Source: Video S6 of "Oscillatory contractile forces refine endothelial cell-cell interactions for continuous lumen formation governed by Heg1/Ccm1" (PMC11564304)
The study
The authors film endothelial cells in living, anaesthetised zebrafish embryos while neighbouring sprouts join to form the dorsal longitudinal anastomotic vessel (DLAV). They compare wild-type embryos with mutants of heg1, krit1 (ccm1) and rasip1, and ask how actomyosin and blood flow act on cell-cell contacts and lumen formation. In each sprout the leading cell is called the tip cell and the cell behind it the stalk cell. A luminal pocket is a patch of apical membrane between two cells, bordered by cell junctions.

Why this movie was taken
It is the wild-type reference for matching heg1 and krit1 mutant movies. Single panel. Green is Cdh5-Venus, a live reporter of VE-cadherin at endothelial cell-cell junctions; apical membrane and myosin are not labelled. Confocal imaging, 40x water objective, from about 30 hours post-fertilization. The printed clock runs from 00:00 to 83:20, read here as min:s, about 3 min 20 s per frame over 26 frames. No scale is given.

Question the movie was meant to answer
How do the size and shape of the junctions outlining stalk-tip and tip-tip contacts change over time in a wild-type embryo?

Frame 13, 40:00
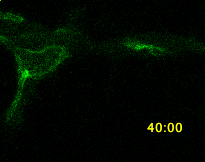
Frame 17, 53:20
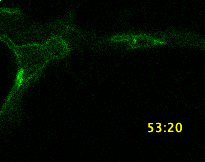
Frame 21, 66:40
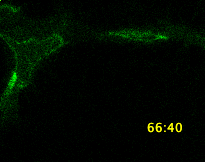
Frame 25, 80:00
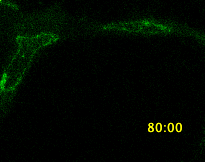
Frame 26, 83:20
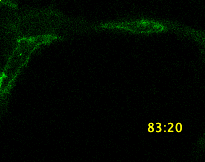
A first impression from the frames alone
One arm of the ring lets go, retracts with a VE-cadherin-rich tip, and the adjoining border straightens. Seen: until frame 21 two narrow junctions run along this arm to the field edge, and the border between arm and stalk is concave. In frames 22-24 an end comes into view, moves back toward the ring and rounds into a small bright knob. By frame 25 only a corner remains and the border is nearly straight. The end moves against the drift of the node. Inference: loss of curvature alongside retraction suggests the arm had been pulling on the ring and that an attachment was released, as in a neighbour exchange or the pruning of one contact. This is more specific than slow shortening. It could set which direction the ring elongates, because the stalk end closes in the same period. The arm leaving the focal plane remains an alternative.

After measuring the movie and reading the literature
Corner of a vessel junction ring pulls in
In one forming zebrafish vessel, a pointed corner of a junction ring pulled in over about 10-13 minutes; its end had been visible earlier, and the movie does not show that it broke loose or why it moved.

This is one event in one wild-type ring. Its cause was not tested: myosin is unlabelled, and no wider field, z-stack or cut is available.

The ring between stalk and tip cell begins with three corners. The corner facing away from the neighbouring sprout draws in during frames 22-26. Its end moves from x=3 to 18 while the node moves outward, so drift is not the explanation. The span to the opposite end of the ring falls from 59 to 41 px in 10 min.

Two parts of the first account do not survive. The end does not first come into view in frame 22: the same bright, pointed, closed end is in the field in about frames 4-12, then sits at or beyond the edge. Since the span in frames 13-21 is known only as a lower bound, sudden release cannot be told from shortening that began earlier. The straightening is also weaker than it looks. The contour's turning angle falls from 68 to 46, 52 and about 26 degrees in frames 22-25, but the last value uses a short chord, a second bend measure shows no clear fall, and the fixed-stretch curvature slides off the bend as it moves. The border was about as straight in frame 15 with the arm present, and gently bent in frames 3-7 at full span. Shape therefore gives no sound evidence of tension.

The likeliest account is a corner withdrawn during ring constriction. The source paper plots this ring's area falling after 60 min and shades it as constriction; its panels show the arm at 40:00 and not at 80:00, without remark. In two wild-type movies corners vanish as the whole ring shrinks, by eye. An isolated corner withdrawal recurs in 1 of 5 movies opened, the krit1 mutant: an arm of 24-27 px is gone by frame 49. That case also counts against the account, because the published area of that ring rises overall. The heg1 movie and a third wild-type movie show none.

A weak tether that gave way off-field remains possible: faint signal lies beyond the end, and a thin line extends from the heg1 arm. The nearest opened work is the source paper, with PMC11550478, which describes local constriction and straightening with myosin hotspots. What is left as new is small: one withdrawn corner here and one in a krit1 mutant. More rings with myosin labelled would show whether the two share a cause.

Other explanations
Release of a pulling attachment (about 20%). For: the span was 73-77 px in frames 4-12, then about 18 px went in three intervals; one contour measure of the bend falls with it; faint signal lies beyond the end, and in heg1 S7 a thin line continues beyond the arm. Against: no junction is seen beyond the end while it is in view; the bend did not follow arm length in frames 3-15; losing a corner removes the bend by geometry. The moment of any release is off-field (frames 13-21). The tests needed, a wider field or laser cutting, cannot be run.

Withdrawal without constriction, by cell movement or relaxation (about 10%). For: krit1 S8. Against: this ring's published area is falling at that time.

Neighbour exchange or pruning (about 5%). No fourth contact or new junction is seen; cells are not individually labelled.

Leaving focus or foreshortening (about 5%). Tip brightness is kept (69-106), and Methods describe z-projections; embryo rotation cannot be tested. Mean brightness falls 18% by frame 26, partly as tissue leaves the field.

Drift alone is excluded: end and node move in opposite directions.

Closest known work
Nearest: PMC11564304 (source, opened). Same embryo; reports constriction of this ring, junction straightening and loop retraction. Left as new: only that one corner of this ring is withdrawn, and that a similar corner is withdrawn in the krit1 movie.
PMC11550478 (opened, keyword passages): WT Myl9a hotspots with Cdh5 aggregation and local straightening or constriction of junctions. Same class of behaviour; corner withdrawal not described in the passages read.
PMC6119192 (opened, keyword passages): oscillating junction-based lamellipodia at ring poles elongate DLAV junctions. It concerns extension, not withdrawal.
PMC8380458 and PMC8318303: search-result openings only, not opened; relevant to neighbour exchange and pruning.

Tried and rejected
Automatic local bend jumps between the node and arm corners; it is not used for timing, but it shows no clear straightening and is reported as evidence against. Fixed-stretch curvature does not follow the bend as it moves, so its near-zero values overstate straightening. Turning angle in frames 1, 2 and 14 depends on threshold. S1 ring width merged tissue in early frames; S3 corner tracking and myosin ratio followed noise, so both movies are by eye only. Krit1 arm length is threshold-dependent before frame 36, and the base detector fails after frame 50. The fitted arm axis varied. My first report called the background beyond the end dark and the straightening confirmed; both were too strong.

